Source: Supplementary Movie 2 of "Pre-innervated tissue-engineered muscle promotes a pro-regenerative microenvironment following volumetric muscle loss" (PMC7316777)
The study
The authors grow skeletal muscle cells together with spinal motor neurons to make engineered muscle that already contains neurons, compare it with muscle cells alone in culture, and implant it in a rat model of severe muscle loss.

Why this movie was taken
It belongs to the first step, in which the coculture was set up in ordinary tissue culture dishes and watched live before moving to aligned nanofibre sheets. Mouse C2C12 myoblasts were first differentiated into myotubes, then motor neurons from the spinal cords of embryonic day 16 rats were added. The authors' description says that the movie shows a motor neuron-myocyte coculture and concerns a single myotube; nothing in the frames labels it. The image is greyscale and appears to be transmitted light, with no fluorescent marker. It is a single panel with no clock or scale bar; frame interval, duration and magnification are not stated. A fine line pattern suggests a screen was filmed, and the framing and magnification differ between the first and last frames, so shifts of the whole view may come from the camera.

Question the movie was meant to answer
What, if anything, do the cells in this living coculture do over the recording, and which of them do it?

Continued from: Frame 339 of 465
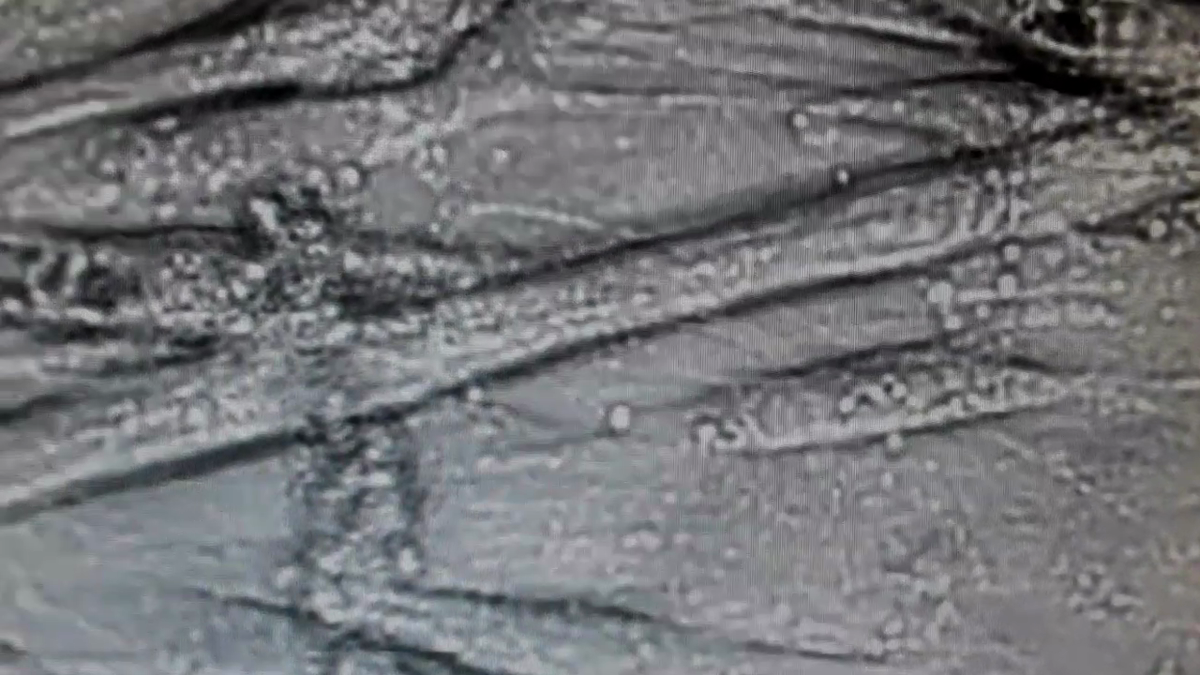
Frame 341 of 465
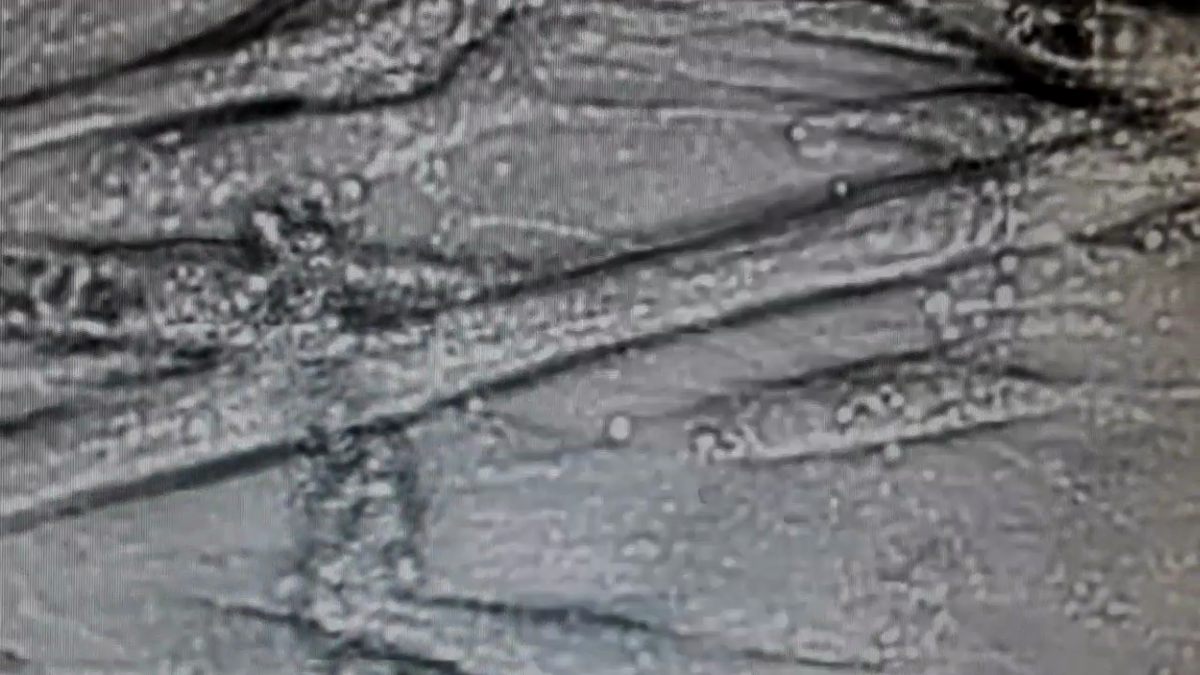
The muscle cells remain at resting length over these two frames, with no local contraction. The long myotube, the cell above it, the crossing clump and the loose particles all move the same way by nearly equal amounts, mostly in the last frame. The slight differences change gradually across the field, as a moving camera would produce. The fibre does not slide past the free particles beside it, its edges stay straight, and the vesicle-like bodies in the cell next to the clump keep their order.

This supports reading the previous jump as a disturbance of the camera or dish, since no fibre is left shortened or seen relaxing on its own. The myotube is probably still unactivated, with little calcium available to engage actomyosin. Two frames are very brief, however: at ordinary video speed, which is not stated, they would cover under a tenth of a second, so a contraction just starting could still be too small to see.

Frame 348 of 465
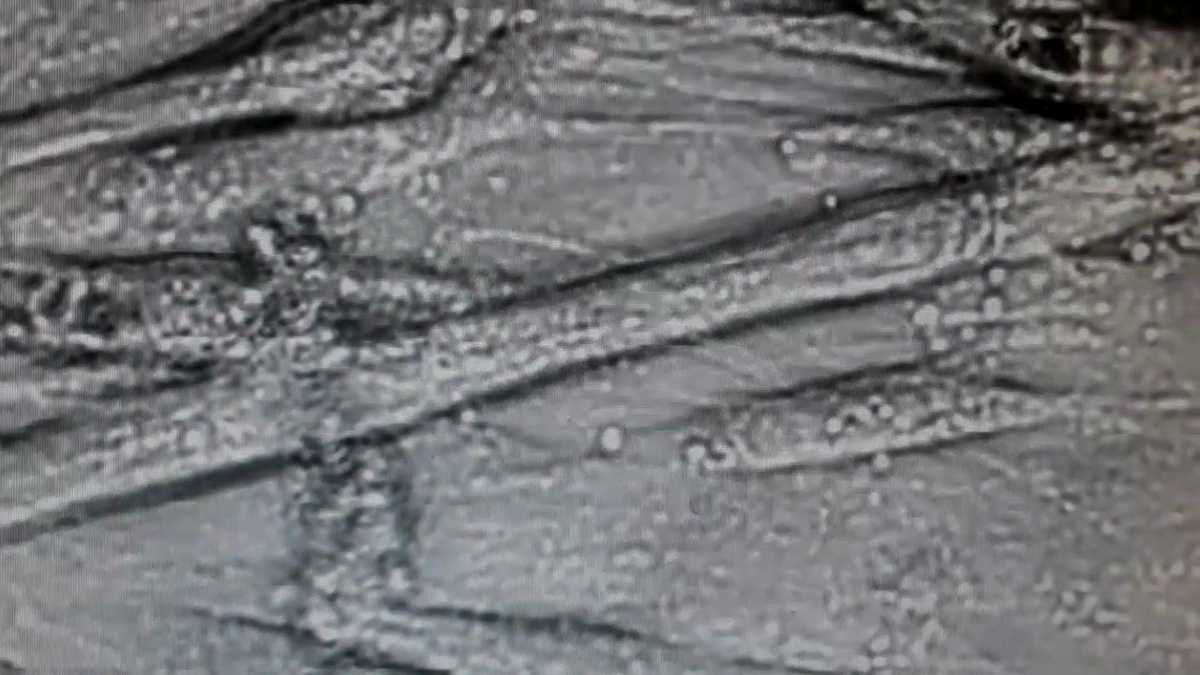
The muscle cells stay at resting length, with no local contraction over these seven frames. The long myotube, the small round body on its edge, the clump crossing it, the blunt-ended cell beside it and the loose particles all shift the same way. Their spacings close slightly, both along and across the fibre. A shortening fibre would draw material in along its own axis and leave free particles behind, so a camera that moves and backs off a little explains this better. The granules in and above the clump also keep their order, with no pull and return.

Nothing here looks like relaxation after the earlier jump, which supports the view that it was a disturbance rather than a twitch. The myotube is probably between activations, with actomyosin idle and adhesions holding its length. Its earlier contractions were separated by pauses much longer than seven frames, so this quiet is part of its irregular pattern and says nothing about whether a motor neuron has formed a synapse.

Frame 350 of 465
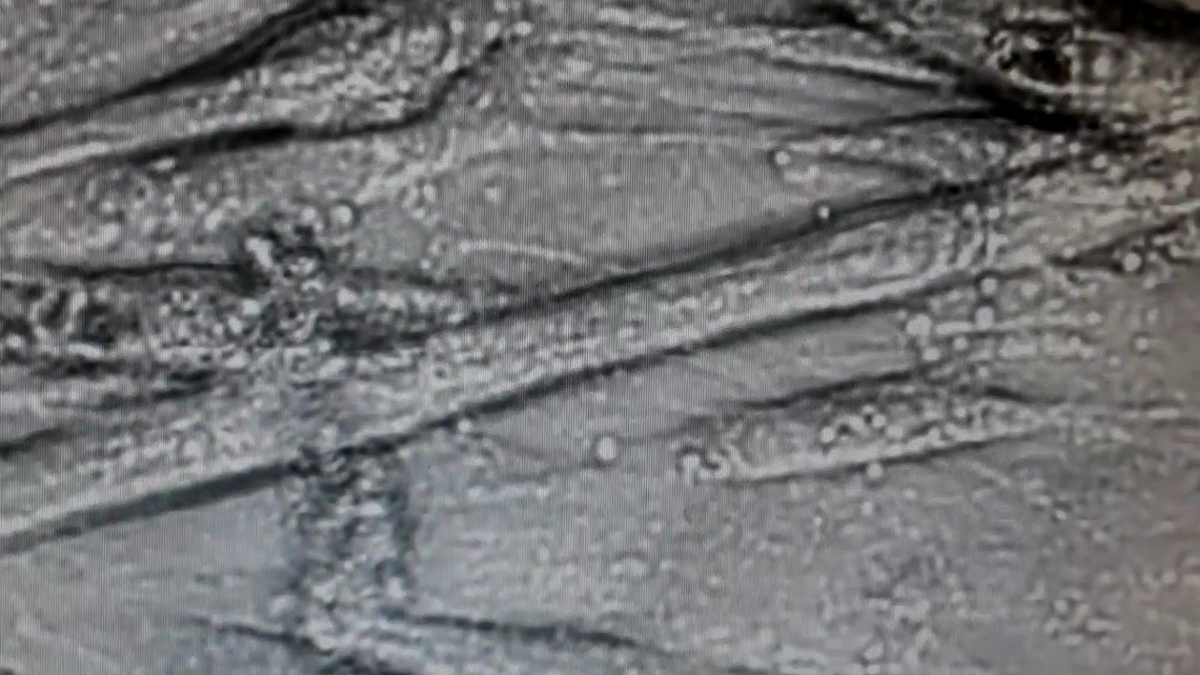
The muscle cells again stay at resting length, with no local contraction over these two frames. The long myotube, the round body on its edge, the clump crossing it, the blunt-ended cell and the free particles all shift together. The small differences between them change gradually across the field, so this is more camera or dish movement. The packed granules and vesicles where the clump meets the neighbouring cell also keep their order, so that cell shows no internal pull either.

The fibre has therefore neither shortened nor visibly recoiled since the earlier jump, which again favours a disturbance over a twitch. Its actomyosin is probably still idle, with adhesions holding its length. Two frames are too brief to rule out a contraction just beginning, and a motor neuron firing without moving the muscle would not show.

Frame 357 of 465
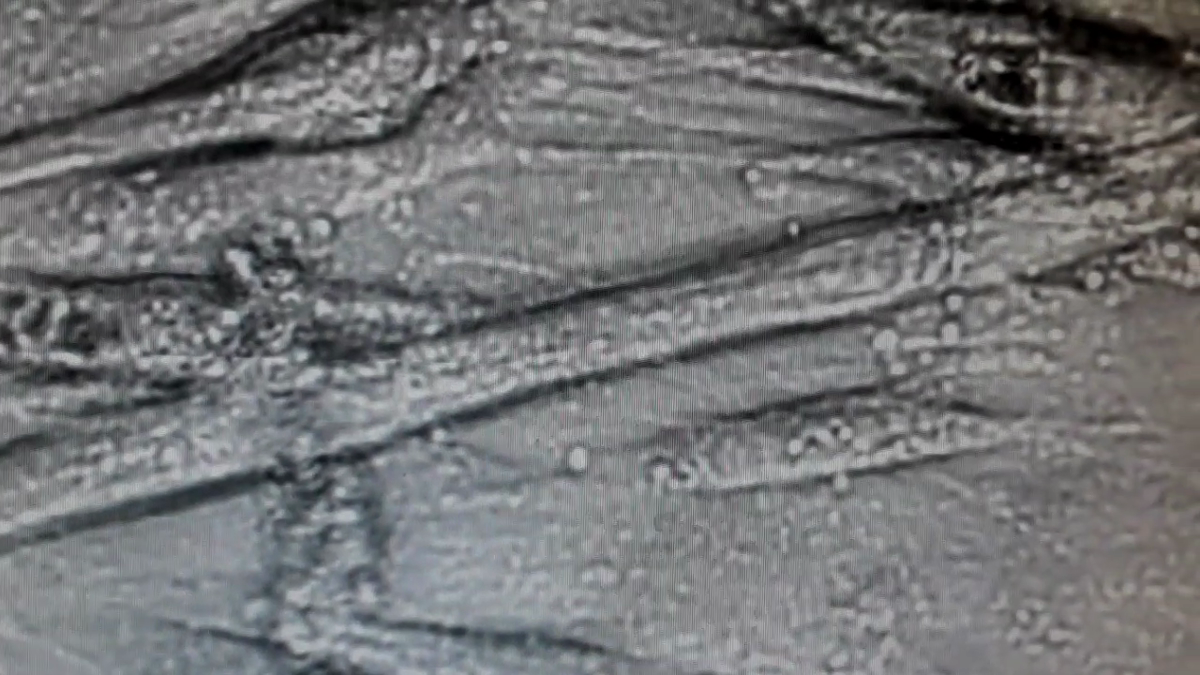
The long myotube stays unshortened over these seven frames, and this stretch includes a useful check where it meets the crowded cells near its far end. The curved bands inside the fibre there, perhaps membrane folds or the outline of a nucleus, keep their order and spacing relative to the small beads just outside its edge. Active sarcomeres would have bunched these bands or slid them past the beads. Instead, the fibre, its neighbours, the crossing clump and the free particles drift together and close up slightly in a pattern that changes smoothly across the field, so the camera is still moving.

Actomyosin is therefore probably still idle along the visible length of the fibre, near the clump and near its junction with other cells alike. A very small contraction with the ends held fixed could still escape notice, and the stillness does not tell us whether any axon has formed a synapse.

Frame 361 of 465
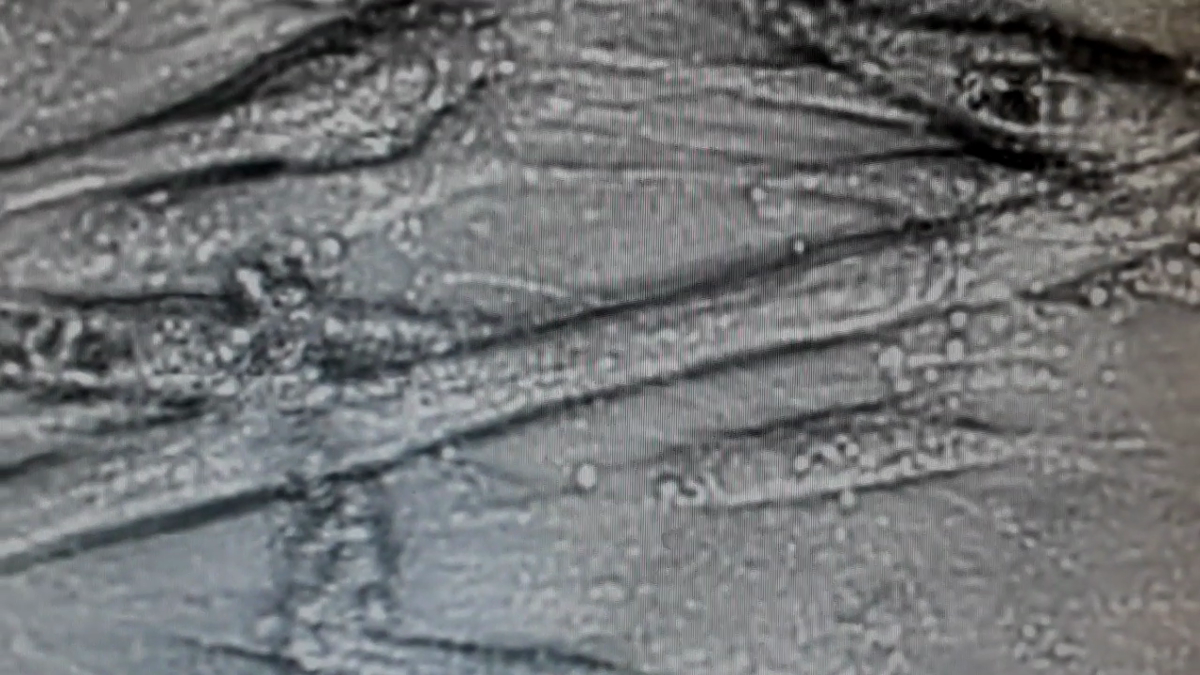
The muscle cells stay at resting length over these four frames, with no contraction I can resolve. The long myotube, the round body on its edge, the crossing clump, the cells above and the free particles all move the same way. The movement builds over the four frames and its largest step is the last. It spans separate cells and loose particles alike, so it fits a continuing shift of the camera or dish, like the movement around frame 339.

The vesicles and granules within the clump keep their order, so no cell there shows a local pull. The fibre's own granules soften into streaks as the view moves, but texture in neighbouring cells softens too, and the bands near the far end do not slide toward the clump as they did in each contraction. Softened texture without that inward sliding is not a twitch. Actomyosin is probably idle, and the pause that began after frame 326 continues.

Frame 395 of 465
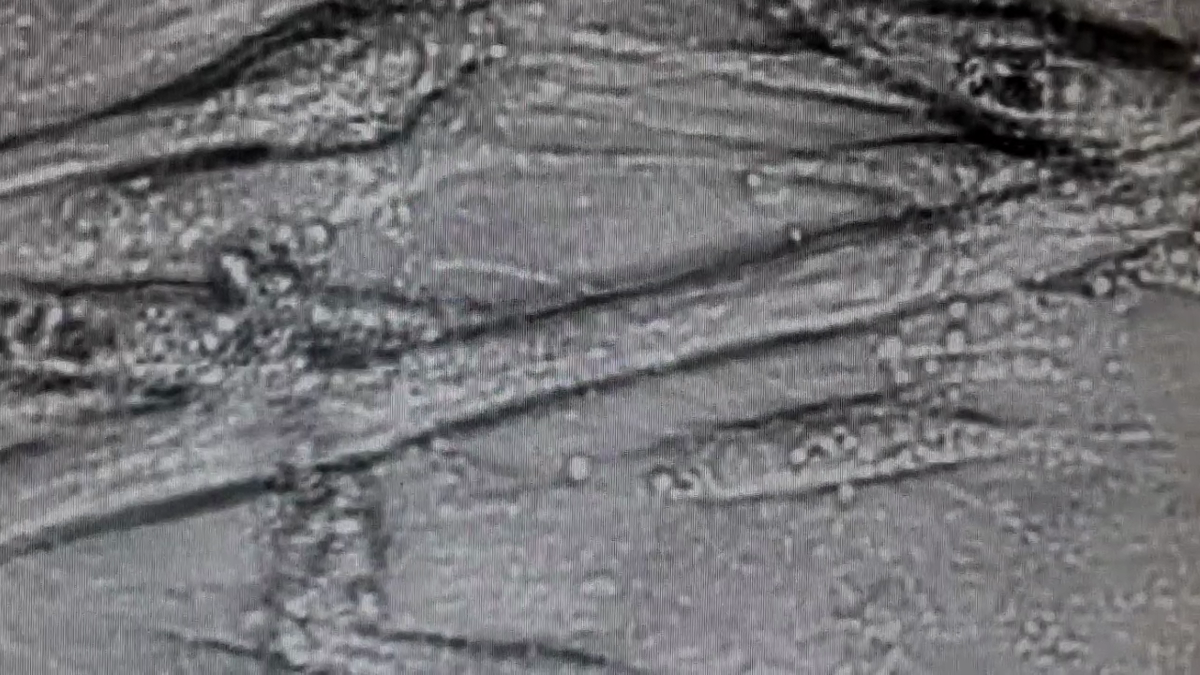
The long myotube breaks its pause with the most sustained contraction so far. At frame 368, seven frames after the last camera shift, its two halves start to converge. Shortening reaches about 2% by 369 and deepens to about 2.3% at 375 to 382. It then falls to about half at 383 and to roughly a third by 395, so this frame catches the fibre still partly shortened. The middle thickens as the lower edge bows out, and the far-end bands slide toward the clump.

Free particles, the spindle cell and the beads do not follow, so this is not the camera, whose magnification meanwhile spreads the whole field. Holding the shortening for about twice as long as before probably means activation was repeated before calcium could be cleared, a partly fused contraction. The smoother look of the granules comes while they are being carried along. The clump's upper part is pushed outward again, so it remains attached to the fibre. Whether a burst in a motor axon or repetitive firing by the myotube itself sustains the pull remains unknown.

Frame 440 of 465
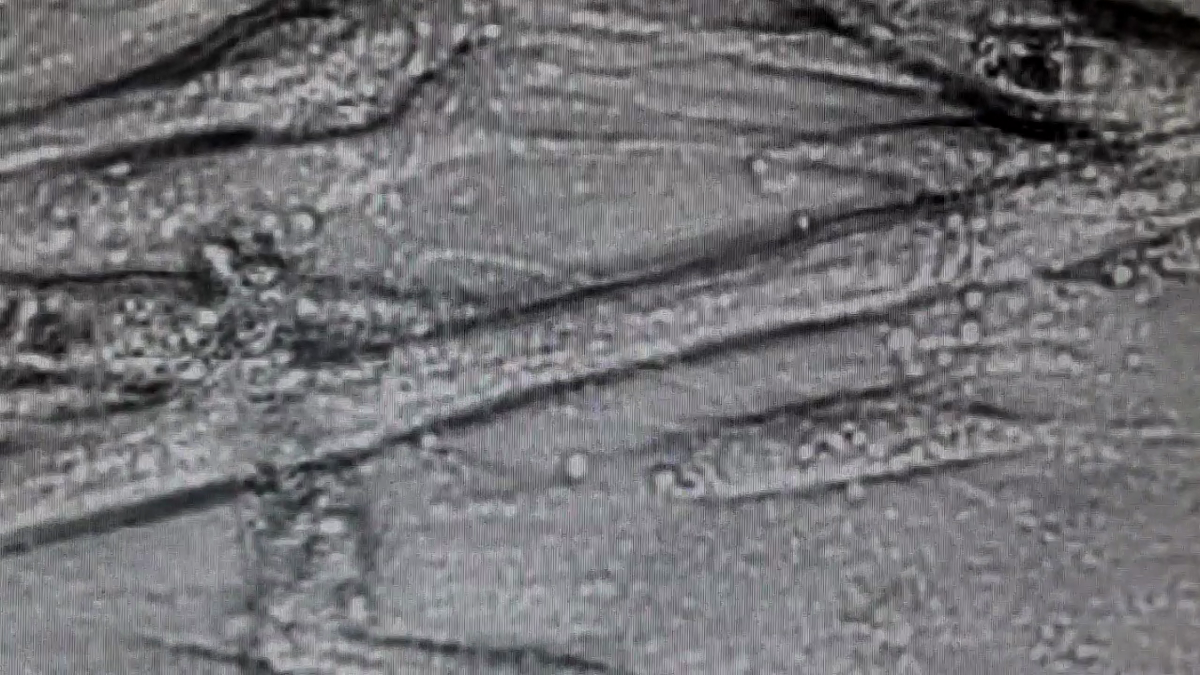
The long myotube contracts once more, from its partly shortened state, and then relaxes to rest. At frames 396 to 402 it shortens again to about 2.1%, almost as far as in the sustained contraction just before. Most of the shortening is gone at 403, and the remainder fades until about frame 420. The far-end bands and the granules near the clump slide inward and return, so the softened texture that later sharpens goes with a true contraction and relaxation.

The fast part of the recovery fits myosin releasing actin as calcium is pumped back into the sarcoplasmic reticulum. The slow tail is probably elastic recoil of the cell and its attachments. The spindle cell beside the fibre and the beads near its end hardly move, and magnification alone spreads cells and particles afterwards. Renewed activation before full relaxation repeats the grouping seen earlier in this fibre. The trigger is still unseen, since no neuron is marked and no synapse is resolved.

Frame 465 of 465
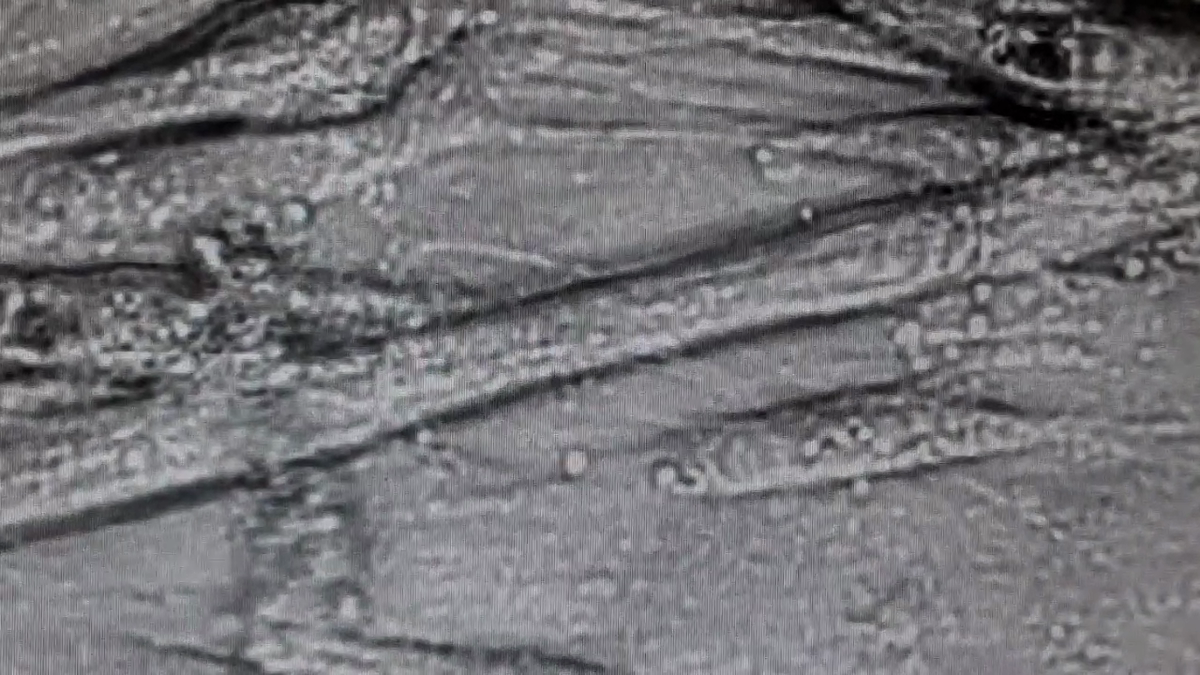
The long myotube ends the recording at rest. No new contraction follows the one that ended near frame 403: the spacing between the clump and the far-end bands holds steady, and the fibre's edges and the round body on its border keep their places. Cells and free particles spread apart together with magnification. The granules beneath the clump and the clump material below the fibre lose some grain, but nothing slides inward, so this softening is not a contraction.

Across the whole recording this one myotube contracted repeatedly and irregularly, in groups separated by pauses, and always returned close to its starting length. It therefore has working contractile machinery, held by ends firm enough to stretch it back, and the neighbours' stillness shows that activation was confined to it. In a coculture of rat spinal explants with human myotubes, blocking acetylcholine receptors stopped such contractions [PMC7599749]. No such test is visible here, and C2C12 myotubes can contract without neurons, so neural drive remains open.

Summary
A motor unit works when a motor axon releases acetylcholine, the muscle fibre depolarises, its sarcoplasmic reticulum releases calcium, and myosin pulls on actin. This culture supplies both partners: myotubes fused from C2C12 myoblasts, and added spinal neurons, which cannot be identified here without a marker.

One long myotube, crossed by granular clumps, contracts repeatedly. I count eleven contraction peaks, at about frames 22, 36, 107, 121, 163, 227, 255, 269, 312, 368 and 396. In each, the part near the clump and the part near the far end converge, so the stretch between shortens by about 1.5 to 2.5%. The middle thickens by about a twentieth where measured, and the last stretch near the crowded end is pulled longer. The fibre then relaxes, often in stages with a slow tail. It rests for long spells around frames 50 to 99, 180 to 226, 328 to 367 and 420 to 465.

The movements are small beside the camera's own changes: magnification rises almost one and a half times, and the whole view shifts between about frames 338 and 361. Those changes carry cells and loose particles together, whereas the contractions do not.

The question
The movie shows one myotube contracting intermittently and relaxing, while most neighbours stay still. The spindle cell below and the beads beside the far end move less than a tenth as far. The clump and a tapering neighbour touching the fibre are displaced with it, most simply because they are attached or pushed. No cell visibly migrates or extends a process. The image changes only about every seven frames, probably the refresh of the filmed screen, and the frame rate is not stated, so speed and frequency in seconds are unknown and very brief twitches may be missed.

The movie does not show what triggers the contractions. Neurons are unmarked and synapses unresolved. C2C12 myotubes left to differentiate can contract alone [PMC6555731], although robust spontaneous contraction is uncommon under conventional culture [PMC4650824]. In another coculture, of rat spinal explants with human myotubes, α-bungarotoxin stopped the contractions [PMC7599749]; that test would settle it here.

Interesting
1. The contractions come in irregular groups and differ in strength. Several start before the previous one has relaxed (frames 36, 121, 269, 396), and the one at 368 to 382 is held longest. This looks like summation of calcium release, driven by a bursting axon or by the myotube's own repetitive firing. I am confident of the timing pattern, not of its cause, and sparse refreshing may distort the peaks. Fast calcium imaging with receptor blockade would separate these.

2. The clump is mechanically joined to the fibre: its upper part is pushed outward and its lower part shifts as the fibre thickens. It could be neurons, or dead cells and debris. It lacks the large, dense, dark mass of the neuron aggregate in the companion movie, but a small group of neurons need not look like that. Neuronal staining (βIII-tubulin, Islet1), a viability dye and α-bungarotoxin would test for live neurons and receptor clusters beside them.

3. Curved bands nested inside the myotube near its crowded end slide toward the clump in the contractions and return. Beyond them the fibre lengthens, so that end behaves as a compliant, attached segment in series with the contracting part. The bands could be membrane folds, nuclear outlines or a site of recent fusion where sarcomeres are sparse. I am confident of the sliding, unsure of their identity. Labelled α-actinin with nuclear and membrane dyes would show whether contractile sarcomeres stop there.

